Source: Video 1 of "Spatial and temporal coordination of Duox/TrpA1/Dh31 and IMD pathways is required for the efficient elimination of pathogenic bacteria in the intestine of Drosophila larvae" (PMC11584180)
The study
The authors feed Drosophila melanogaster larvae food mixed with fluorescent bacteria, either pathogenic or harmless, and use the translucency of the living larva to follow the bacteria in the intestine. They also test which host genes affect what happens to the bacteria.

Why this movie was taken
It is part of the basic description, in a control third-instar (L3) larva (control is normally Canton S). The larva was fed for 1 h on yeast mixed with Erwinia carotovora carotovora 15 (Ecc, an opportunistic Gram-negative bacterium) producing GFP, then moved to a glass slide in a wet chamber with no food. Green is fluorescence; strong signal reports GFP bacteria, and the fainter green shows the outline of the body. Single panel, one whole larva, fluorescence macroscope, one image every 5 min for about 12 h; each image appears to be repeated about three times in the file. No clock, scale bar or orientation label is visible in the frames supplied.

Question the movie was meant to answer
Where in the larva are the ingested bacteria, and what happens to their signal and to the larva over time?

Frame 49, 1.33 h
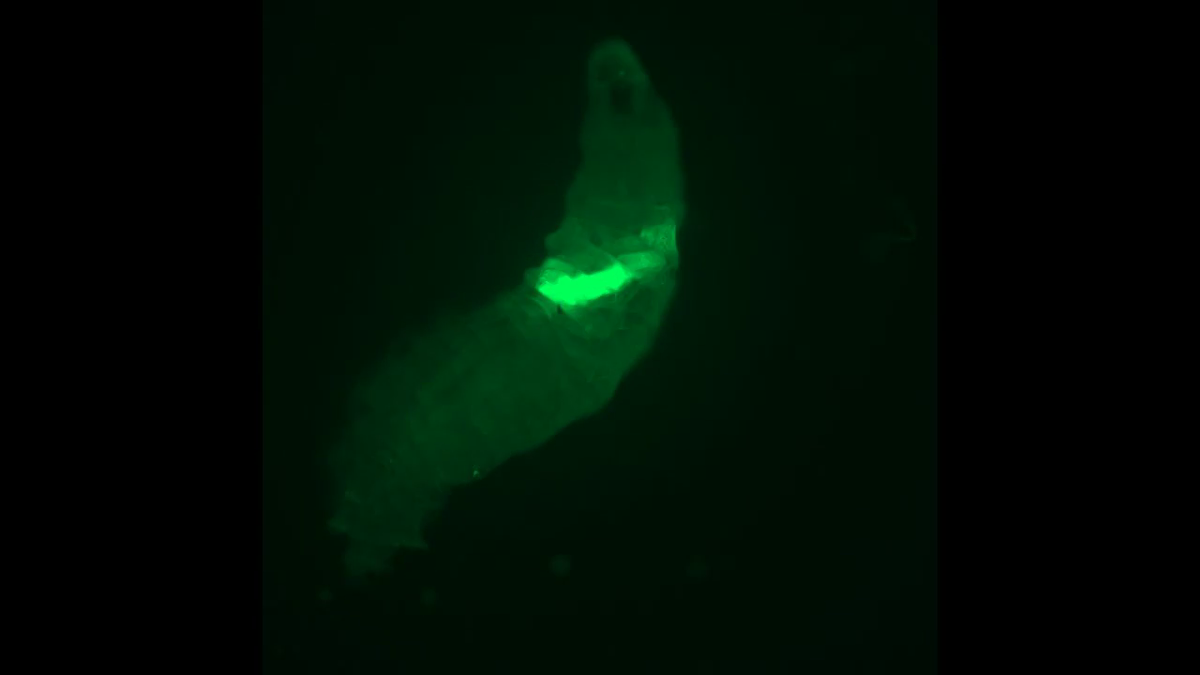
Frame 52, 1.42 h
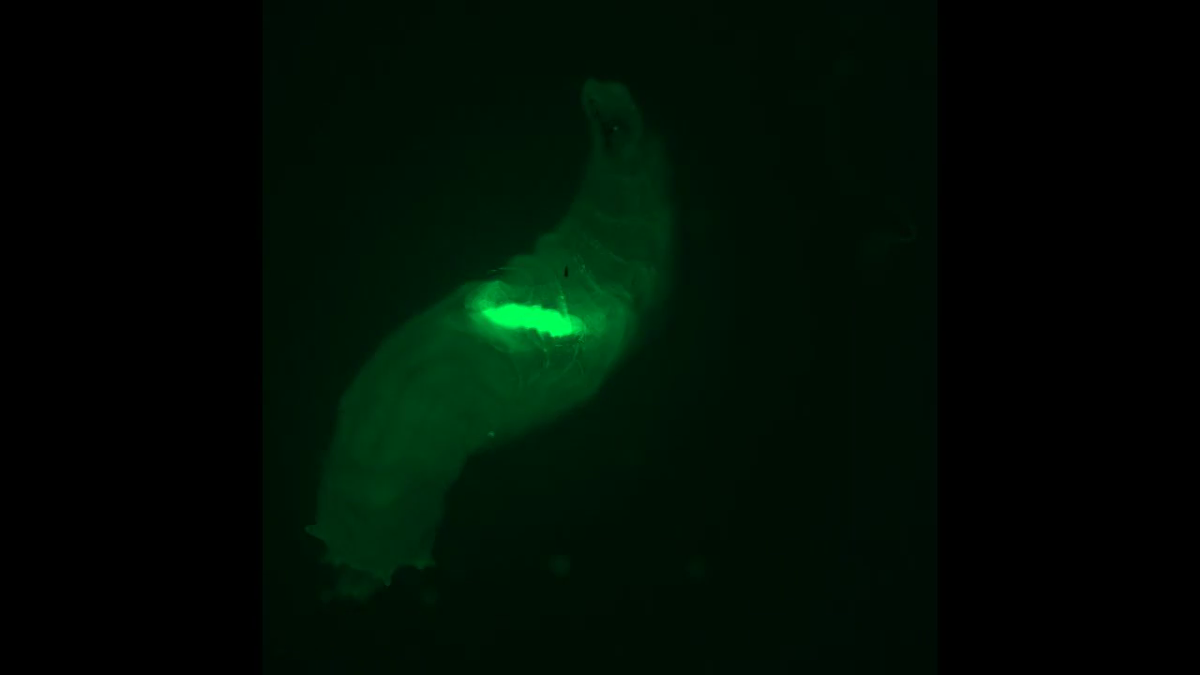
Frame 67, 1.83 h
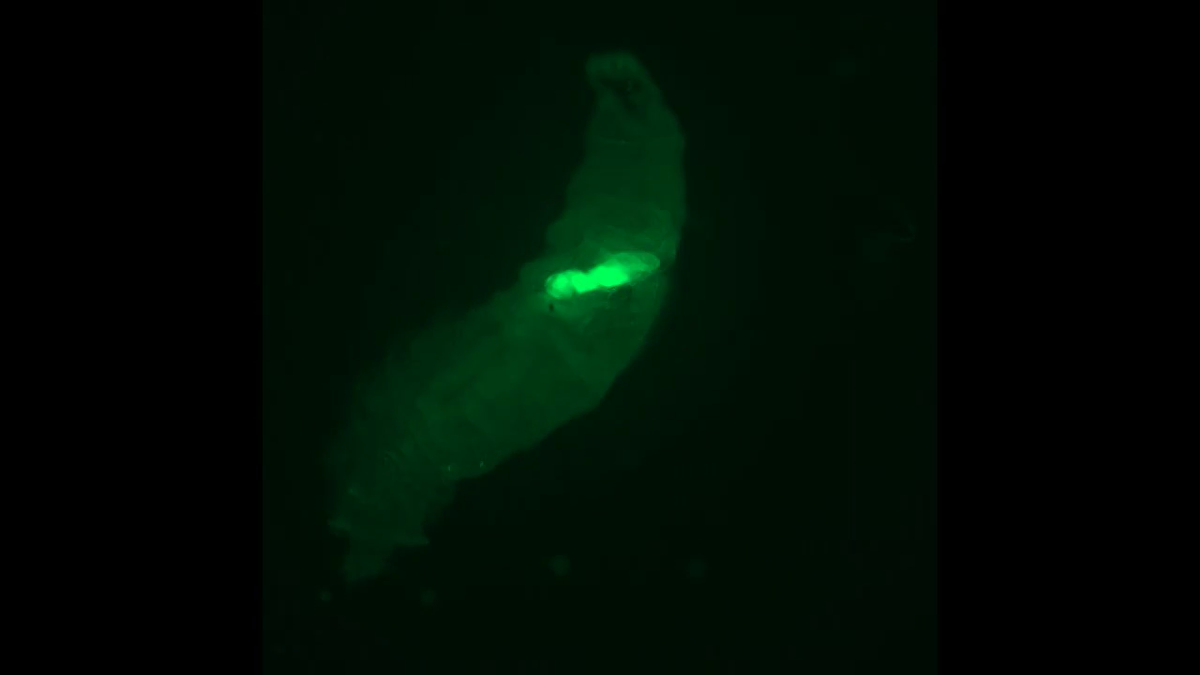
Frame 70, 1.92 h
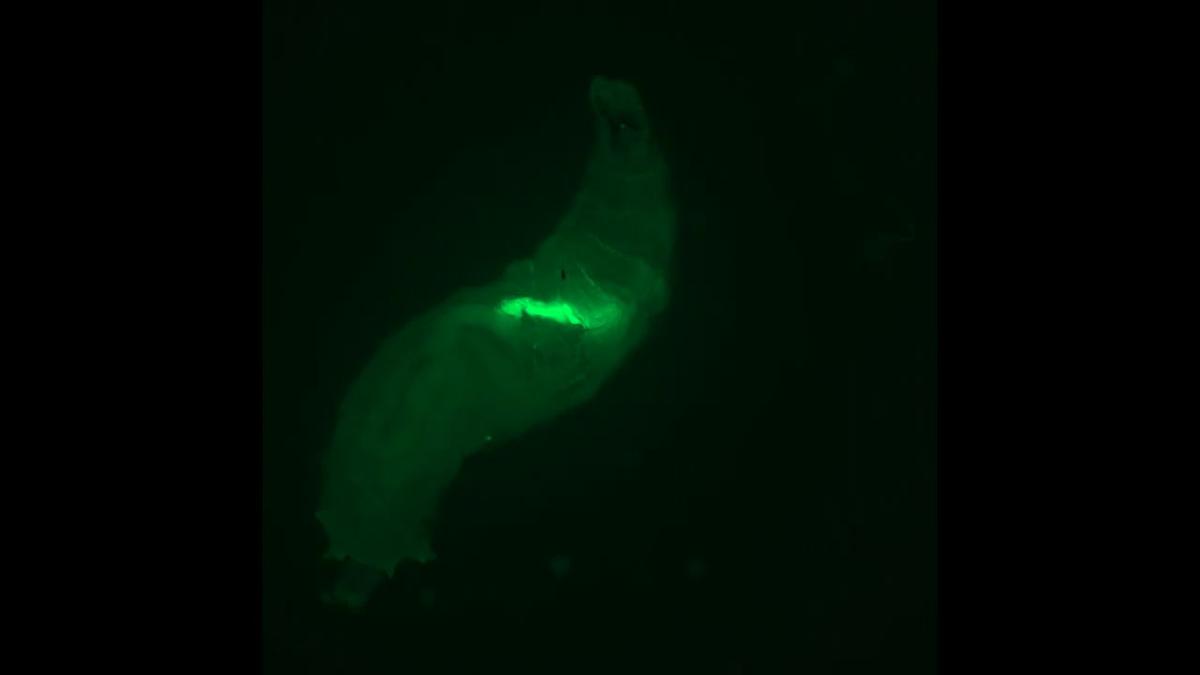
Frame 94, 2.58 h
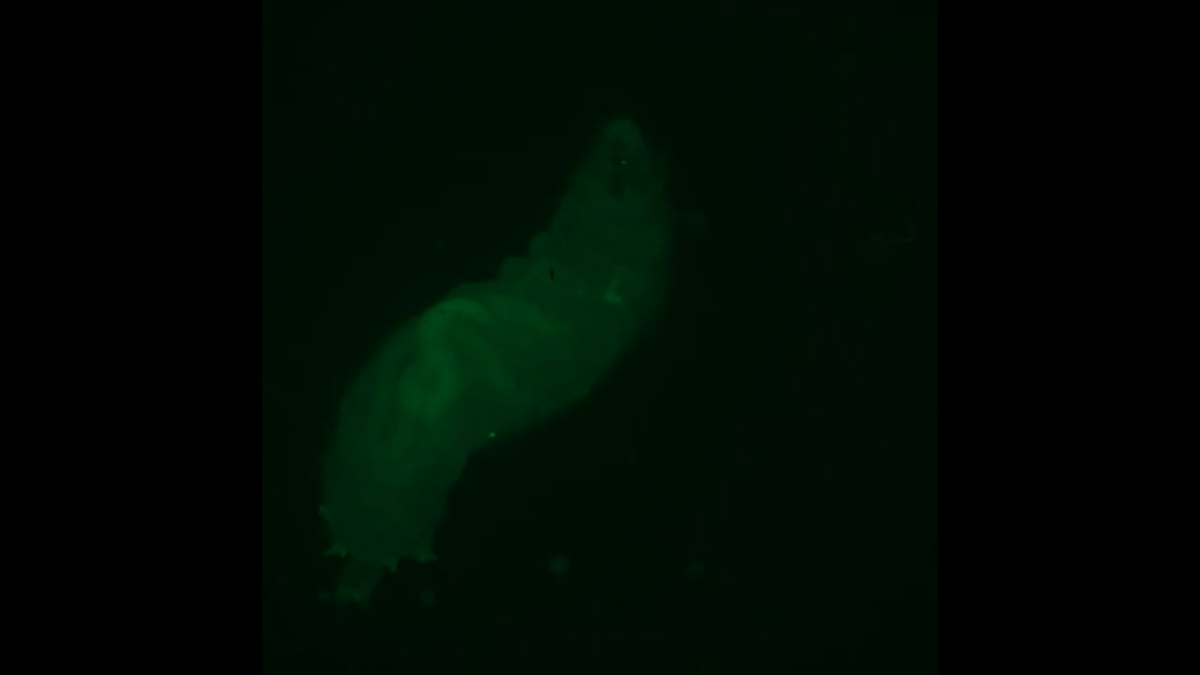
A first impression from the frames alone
Ecc signal is lost in two kinetic steps: a slow fade in place, then a collapse within about 25 min. Frames show a plateau to about 1.4 h, a fall to roughly half by about 2.1 h with the mass still in the same loop, then almost complete loss by 2.5 h. The mass breaks up from both ends, leaving fragments at 2.39 h. A single first-order killing process would not obviously produce this break. Inference: a slow step (killing, permeabilisation or GFP damage inside a closed segment) may precede a threshold step, such as bulk lysis, opening of the holding segment, or a sudden drop in pH. Saturation of the core hides part of the first step and could exaggerate the contrast between the two rates.

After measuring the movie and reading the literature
Trapped gut bacteria lose their glow in bursts
In one fly larva the glow of trapped gut bacteria stayed steady for about 1.3 hours and was gone roughly an hour later, shrinking from its ends in uneven drops, and in one sister movie a co-fed dye had started to slip past the trap one or two images before the glow fell.

What counts against the claim comes first. A slow fade followed by a distinct collapse is not established in this larva and is seen in 0 of 2 other control larvae that clear. The tests it needs (unsaturated imaging, several Ecc control larvae, a permeability or pH reporter) cannot be run on these files.

What is seen, in 1 of 1 control Ecc larva: green from the trapped mass is flat to 1.33 h, about half by 2.08 h and gone by 2.42 h. The mass shortens from both ends and finishes as fragments. The last fall happens without a turn of the body. But the earlier fade includes a fast bout at 1.75-1.92 h, as steep as the final one, spanning a turn. Two slopes are preferred only after thresholding; the whole-field total prefers one straight line and glare outside the body cannot decide. The core is clipped until 2.17 h. Delayed, non-exponential, probably uneven loss is the safe description.

Other movies: Video 3 falls within 25-30 min. Video 2, Bt, takes about 2.5 h. Abrupt collapse is absent in 3 of 3 movies not expected to clear (13, 16, 8), though PGRP-LE fades gradually, and the Dredd and PGRP-LC montages dim too.

I ran one missing test. In Video 3, red dextran behind the trap rises from a baseline of 13-22 to 27 at 35 min, 35 at 40 and 66 at 45, while the same measure in green stays flat; bacterial green peaks at 40 min and then collapses. So in 1 of 1 dye larva passage begins one or two images before the fall, although most dye passes during it. The paper states release follows clearance and draws the valve closed at 6 h. Red persists while green goes, so fluorescence is lost rather than just moved.

Mechanism is untested. I favour GFP loss progressing from the ends of the mass, overlapping with early leakage. Against leakage as the cause: dextran may pass where cells cannot; Video 1's next loop brightens clearly only from 2.25 h, during collapse. Against acid quenching on exit: released Lp and unblocked Ecc remain bright. Killing in a closed segment remains close behind, since CFU loss needs IMD.

The nearest paper is the source itself, which shows this movie as a montage and CFU that hold then drop. New are only the uneven kinetics in one larva and the dye timing in another. Interest is modest.

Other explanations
1. In-place killing in a closed segment, release only afterwards, as the paper states (0.35). For: Ecc in a Rel mutant stays within about 6-15% of its start over 12 h (Video 16); CFU loss requires IMD. Against: dye passes first in 1 of 1 dye larva. Mean control Ecc CFU is still about 6x10^5 at 4H and falls by 6H, while this larva is dark 2.5 h into the movie; larva differences could explain that.

2. The break is created by clipping, threshold and turning within one smooth, roughly linear loss (0.45 for the break; compatible with the above). For: unthresholded total prefers a line; glare ties. Against: drops of 0.28 and 0.45 exceed plateau noise of 0.037, and the second has no turn.

3. The reader's slow permeabilisation then threshold lysis (0.12). No permeability or pH measure; slow phase not continuous.

4. Focus or sinking loop (0.05). Signal does not return and outside glare falls; not tested by a z-stack.

5. Bleaching (<0.03). Flat plateau and Video 16 argue against.

IMD-mutant evidence is itself mixed: PGRP-LE Ecc fades gradually in Video 13; the Dredd Ecc and PGRP-LC Bt montages also look dimmer with time. Fading is thus not unique to controls; the abrupt end is what I did not see in the 3 movies measured.

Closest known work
PMC11584180 (opened; nearest): same movie. It already reports anterior blockage, disappearance of GFP, reversible blockage with dextran release, and CFU that hold then drop. Left as new: uneven fluorescence kinetics with shrinkage from the ends in 1 larva, and dye passage starting 5-10 min before GFP falls in 1 larva.
PMC2933646 LaJeunesse 2010 (opened, passages): Dh31 cells and valve-like junction leading to the acidic midgut. Same anatomy; passages read concern no trapped pathogens.
Search abstracts only, not opened: PMC4699737 (TrpA1 and defecation of pathogens), PMC8304684 (pH-sensitive and insensitive bacteria in C. elegans gut), PMC13420454 (single-cell antimicrobial peptide kinetics in E. coli).
Five searches is a limited basis for novelty.

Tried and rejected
First measurements used a window cutting off the larva's right edge and made the break look stronger; replaced by full-field values (19). Outside-body glare proved noisy with bending (19). Loop-contrast mask contaminated by the mass; pose-matched fits failed in code (21). A check's window missed part of the mass in Videos 2 and 16; replaced (20). Video 3 first plotted on a wrong time axis; on-screen clock used. Red-only pixels in Video 3 were disturbed by motion between channels; replaced by the posterior-region measure with a green control (40). In that measure the high-pass pixel counts are unreliable before 40 min because they pick up body edges, and the region fails at 75 and 85 min when dye fills or leaves it; I use the percentile contrast up to 60 min. In the Bt larva (Video 2) two-slope fits gave no consistent late acceleration: the thresholded fit slows late, the total speeds up (22). Videos 6, 7 and 14 not opened (limit of five).

